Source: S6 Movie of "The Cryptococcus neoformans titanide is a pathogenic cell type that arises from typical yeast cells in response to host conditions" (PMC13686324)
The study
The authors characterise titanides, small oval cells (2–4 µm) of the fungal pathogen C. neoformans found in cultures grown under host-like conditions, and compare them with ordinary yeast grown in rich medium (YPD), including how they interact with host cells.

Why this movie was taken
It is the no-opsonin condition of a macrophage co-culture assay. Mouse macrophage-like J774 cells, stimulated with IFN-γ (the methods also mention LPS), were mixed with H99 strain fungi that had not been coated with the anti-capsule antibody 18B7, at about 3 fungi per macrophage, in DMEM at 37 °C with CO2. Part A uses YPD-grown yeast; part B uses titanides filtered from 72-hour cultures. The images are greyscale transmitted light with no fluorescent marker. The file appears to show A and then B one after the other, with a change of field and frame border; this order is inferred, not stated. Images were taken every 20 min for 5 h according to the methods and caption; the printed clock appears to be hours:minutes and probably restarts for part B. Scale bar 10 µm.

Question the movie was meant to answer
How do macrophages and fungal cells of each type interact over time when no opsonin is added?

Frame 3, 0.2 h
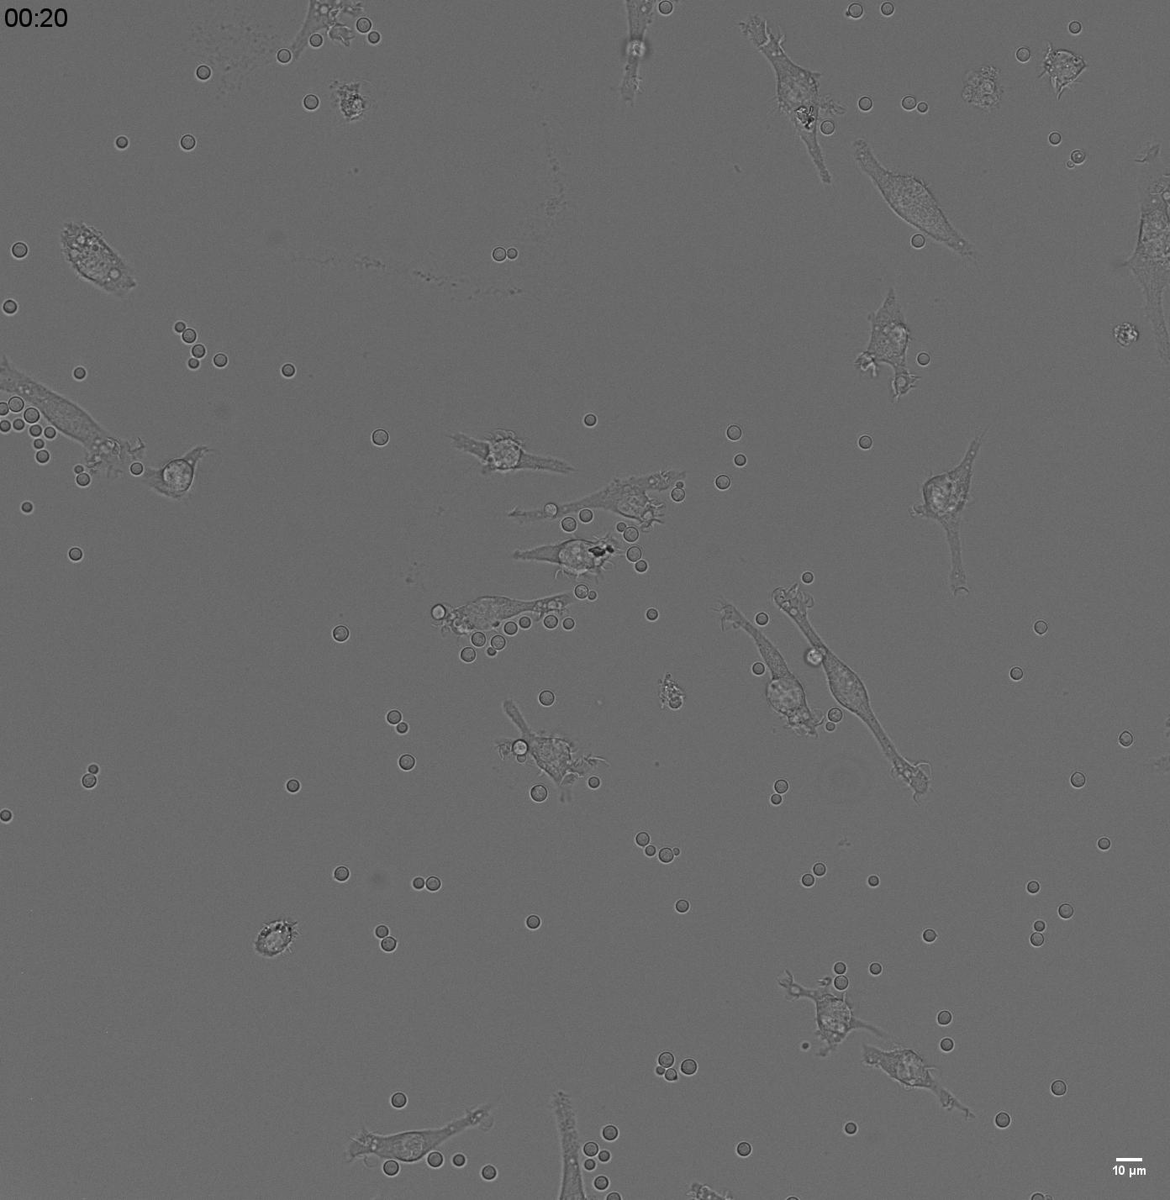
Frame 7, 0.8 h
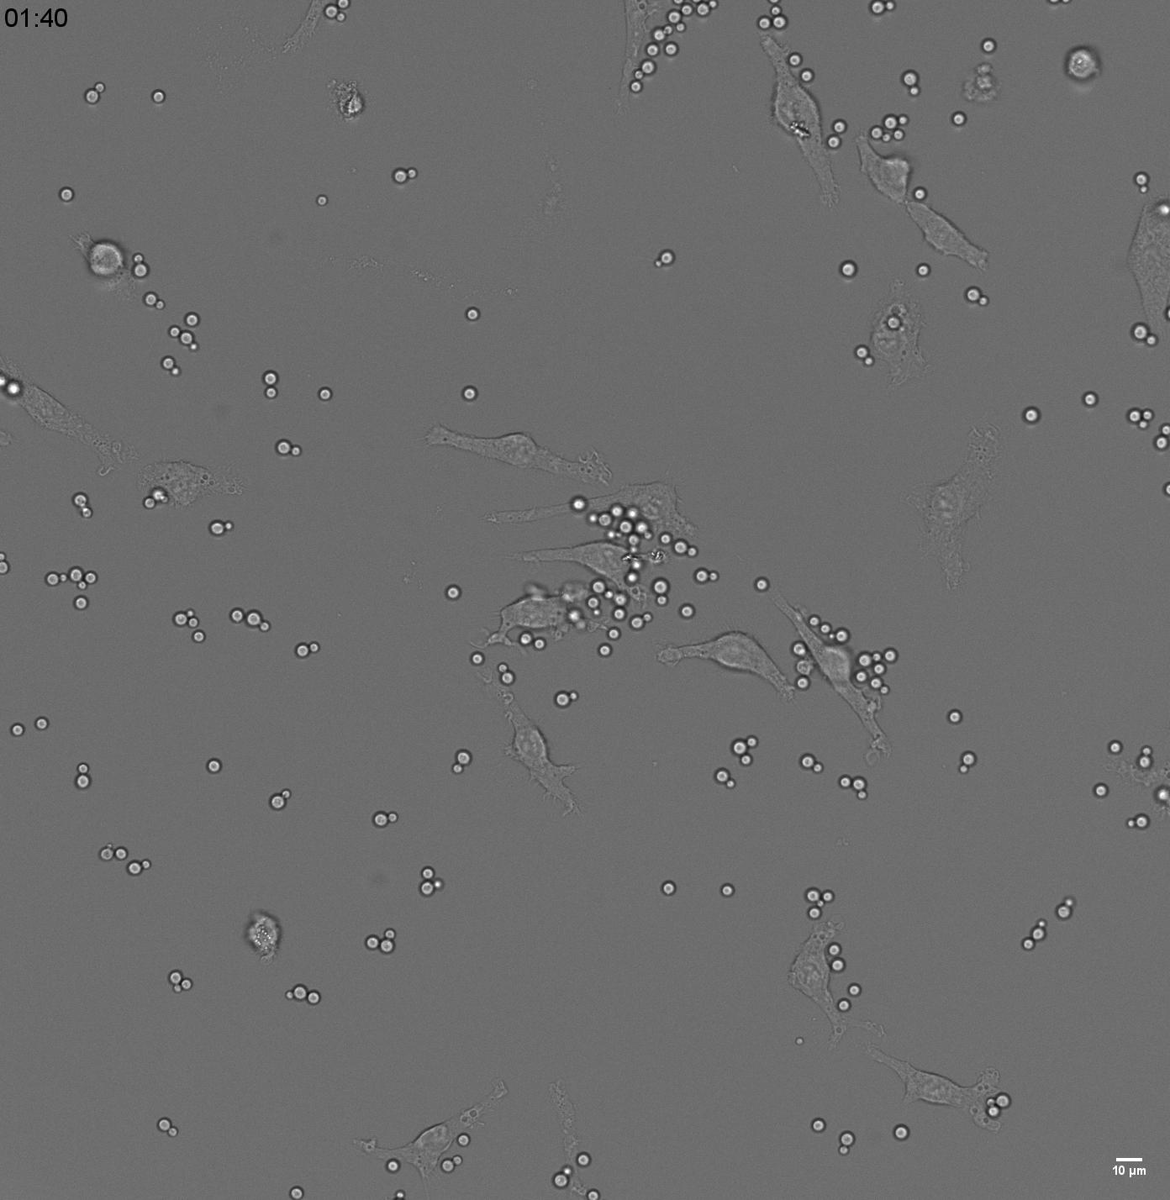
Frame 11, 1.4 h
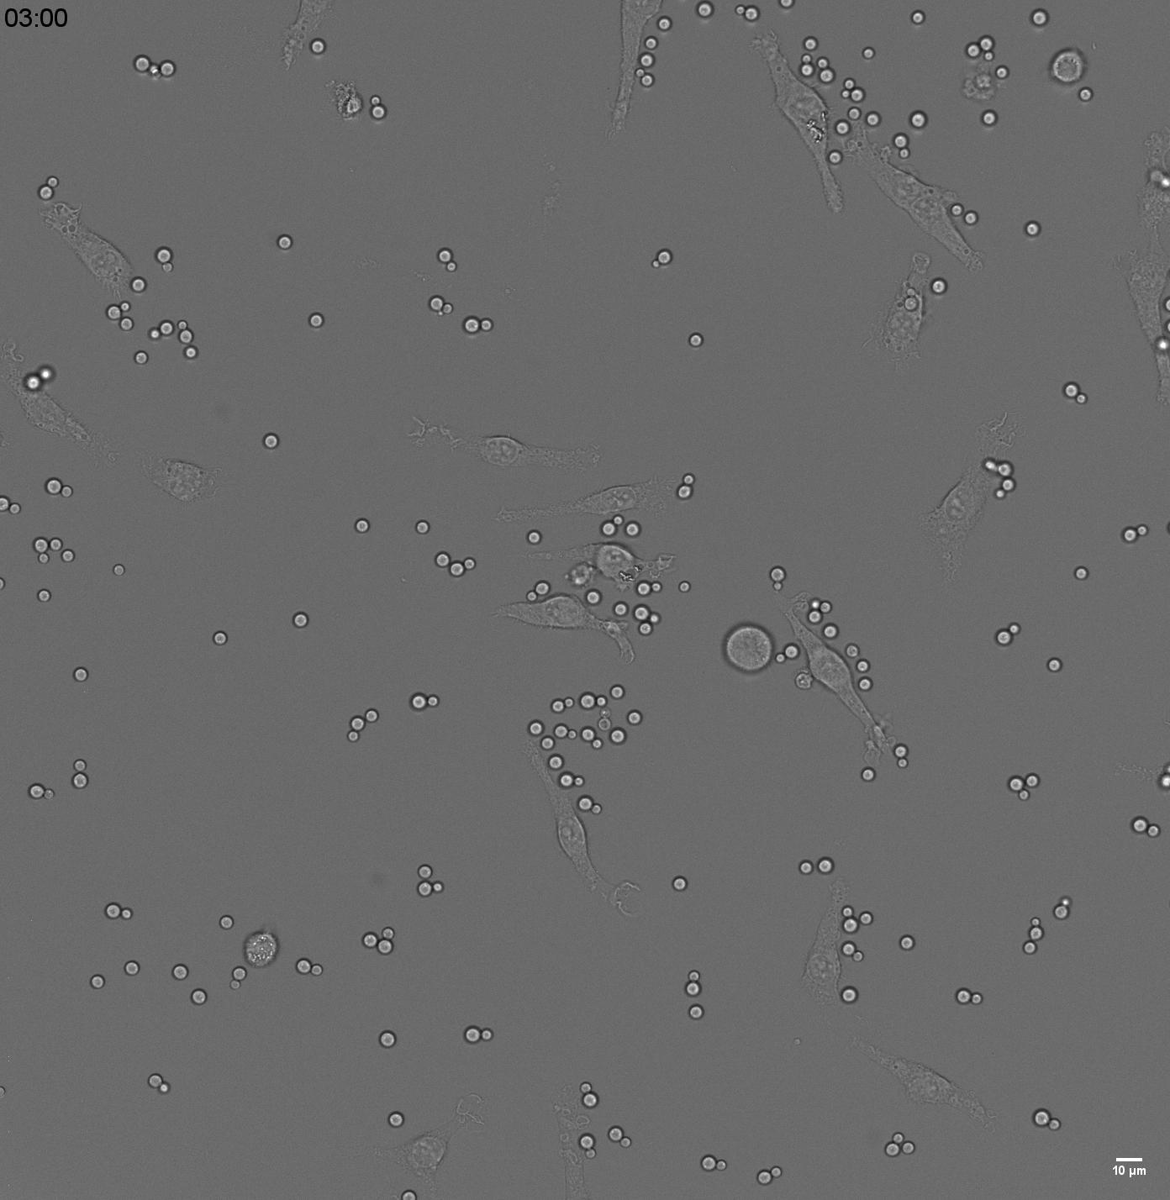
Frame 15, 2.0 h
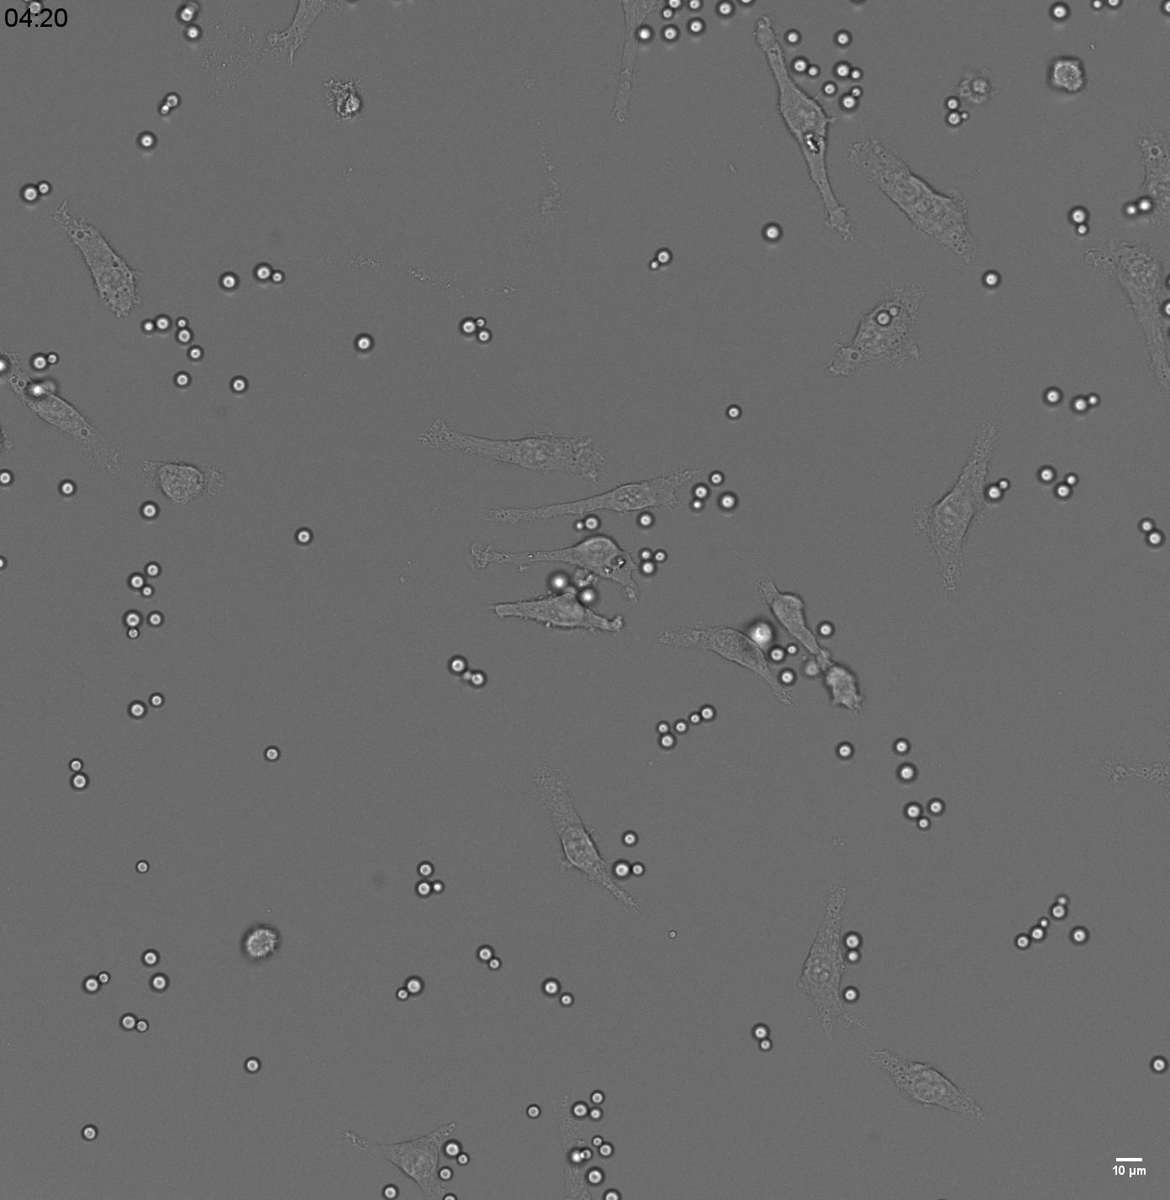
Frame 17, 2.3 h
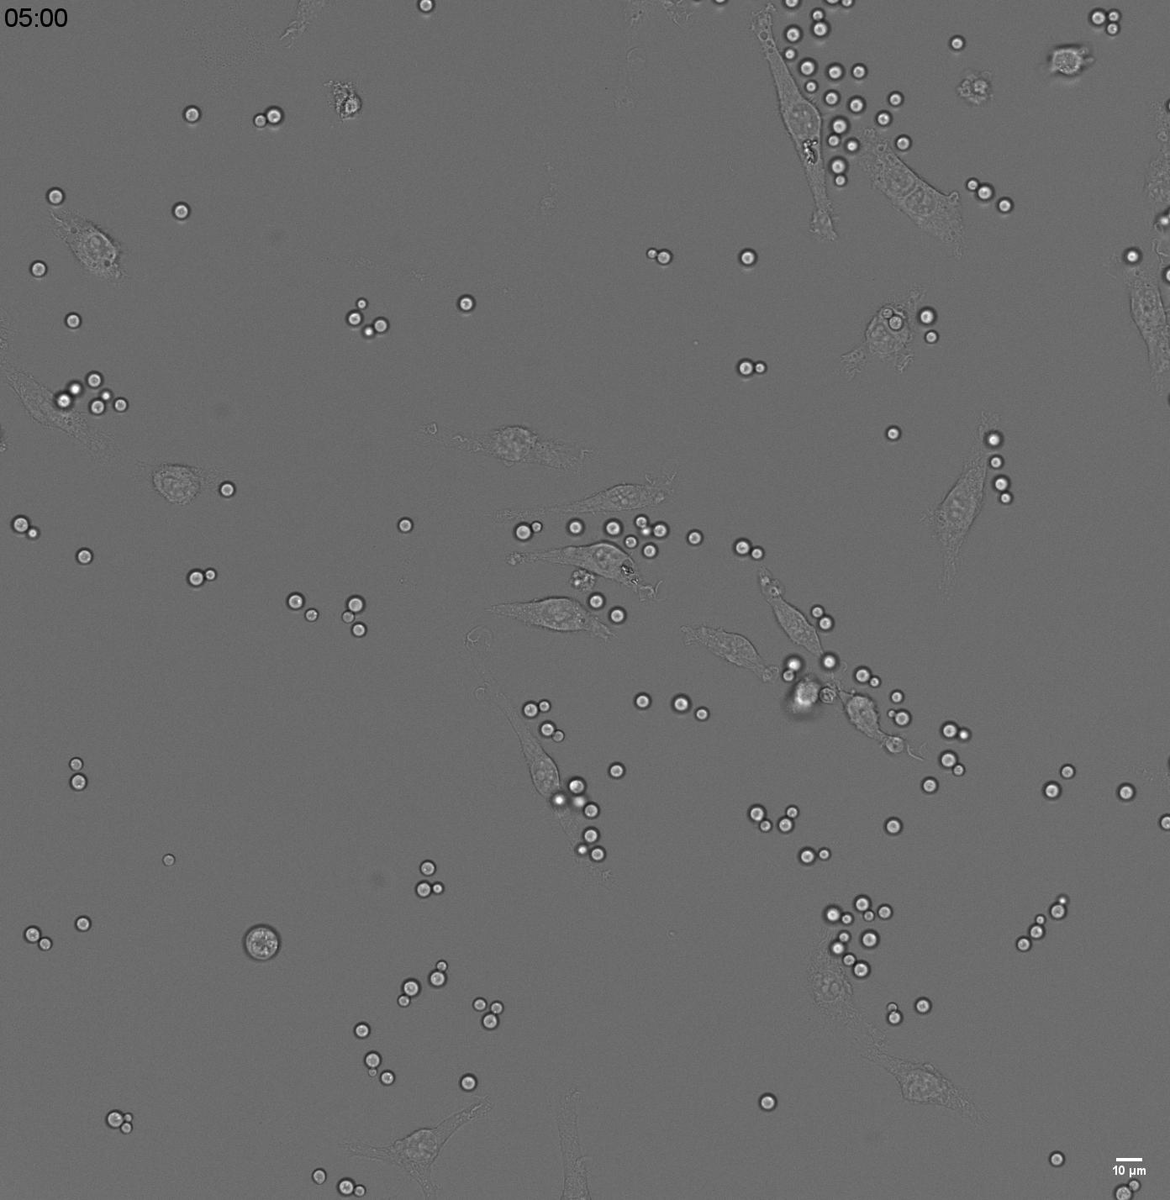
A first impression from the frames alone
A pale, granular, yeast-sized body stays with one macrophage for hours and then lies near its division bridge. The notes do not describe this object. At 00:20 a round profile about as wide as a yeast overlies the spindle's upper shaft. From 00:40 to 03:20 a body of that size sits at the same flank. It is greyer and more granular than the bright free yeast beside it, which mostly come and go. During and after division (04:20 to 05:00) a similar pale body lies near the narrow bridge, although crowding at 03:40 to 04:00 breaks certainty that it is the same one. Low refractility plus hours of co-movement resembles the criteria used for the one accepted uptake. It could be a second, earlier engulfment in a thin pocket of cytoplasm, a dead yeast stuck to the membrane, a stable bleb or a macrophage fragment. If it is a fungus, its position at the bridge also raises the question of how cargo is shared at division.

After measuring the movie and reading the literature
Pale body beside macrophage is probably cell debris
One pale grainy particle, slightly larger than a yeast cell, stays beside one macrophage for most of five hours, but it was there in the first frame and bulges outside the cell, so it is probably host-cell debris rather than an engulfed fungus, although no stain was used to prove this.

The test that would settle this, a fungal wall or outside-only capsule stain, cannot be run on unlabelled images. What follows concerns one body on one macrophage.

The first reader saw a pale granular body next to a macrophage and asked whether it was a second engulfed yeast whose fate at division would matter. The body is real: I located it in 15 of 16 frames of culture A. In 13 of 13 measurable frames from frame 4 it was dimmer than every bright free yeast measured, though that yeast list was selected to be bright. It is slightly larger than a yeast.

Engulfment is not supported. The body is already there in the opening frame, before any uptake could be filmed; a field jump of 41.5 px may have hidden this. In frame 2 it is granular like macrophage cytoplasm and brighter than 52 of 52 yeasts, which were selected as dark. From frame 8 to 12 its outer side faces plain medium in 5-7 of 12 sectors, 5 of 5 frames, while 9 of 9 engulfed yeasts in the opsonised movie S7 score 0-2. No bud was seen.

Several results cut the other way. In crowded frames the medium test gives 1-3 sectors and cannot tell inside from outside, and some outside yeasts in S7 also score low. Frame 3 holds other bright round yeast-sized bodies on macrophages, probably yeast above focus, so its bright look then proves little. Engulfed yeasts in S7 are also pale, 38-65 against 38-57 here, so the reader's main criterion is not evidence either way. I found no comparable carried body in S7 or in a partial look at the titanide half.

The division part is weaker. The macrophage rounds up at 03:40 and a joined pair is seen at 04:20. The body is not resolved at 04:00. A similar body lies beside the bridge afterwards. If it is the same one and outside the cell, as I infer, it says nothing about sharing of cargo.

My best explanation is macrophage-derived debris, about 70%; a dead yeast stuck to the surface is the main rival, about 17%. What holds the body there is untested.

The source paper does not mention it and says only that un-opsonised uptake was rare. Fig 11 could not be opened. Cargo at division, and extruded phagosomes attached to dividing J774.16 cells, are described in PMC2535564. Nothing new is left beyond a caution: a pale body beside a macrophage is not enough to count as uptake.

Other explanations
1. Dead or damaged yeast stuck to the macrophage: 0.17. For: round, near yeast size; dead yeast can lose refractility (general knowledge); no carried body seen where yeast were absent (partial look at part B). Against: larger than free yeasts, granular, already abnormal at 00:00. Untested: viability dye.

2. Engulfed yeast in a thin pocket of cytoplasm: 0.05. For: S7 engulfed yeasts have bright-pixel levels of 38-65, overlapping this body's 38-57, so paleness cannot exclude it; the medium test is uninformative in 5 of 12 frames. Against: present at 00:00, open to medium on one side in 5 of 5 frames from 8 to 12, no engulfing event seen. Uptake before the first frame cannot be excluded by timing alone.

3. Bleb or protrusion still continuous with this macrophage: 0.06. For: same flank for hours. Against: a gap separates it from the shaft in frame 2, and size is nearly constant for hours.

4. Different objects in successive frames, or a focus artefact: 0.02 up to frame 12. Against: similar size and texture at several focus levels. For the frame-14 gap alone, the chance of a swap is about 0.15.

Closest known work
Nearest: PMC2535564 (passages opened). J774.16 macrophages dividing with ingested Cryptococcus; cargo distribution at mitosis is measured, and extruded phagosomes, mostly C. gattii, often stayed attached to dividing macrophages. Same: J774-type cell, a body beside a dividing cell. Differs: known ingested yeast there; here no ingestion is seen and the body does not look like yeast. What is left as new: nothing beyond one unidentified body.

PMC3931709 (passages opened): non-opsonised C. neoformans can attach to and enter peritoneal macrophages; attached and internalised yeast are separated by trypan blue quenching. Same: attachment without opsonin. Differs: labelled yeast, flow assay.

PMC1988836 (passages opened; abstract): cell-to-cell spread of Cryptococcus in J774.16; not this event.

PMC3019512 (abstract only): phagocytosis of dying cells by activated macrophages; context.

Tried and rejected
A dark-halo detector on core brightness failed: it called about 90-105 objects per frame pale because in-focus yeasts have dark centres. A radial-peak version also admitted small yeast and cell edges. Brightness as an inside/outside test was rejected because S7 engulfed yeasts overlap the body. Radial edge radius was unstable (4.5-9.1 px) and is not used for growth. Halo depth did not separate engulfed from outside yeasts in S7. The medium-sector test helps only in uncrowded frames and does not cleanly separate outside from engulfed yeasts in S7. Engulfed and outside yeasts in S7 were hand-picked.

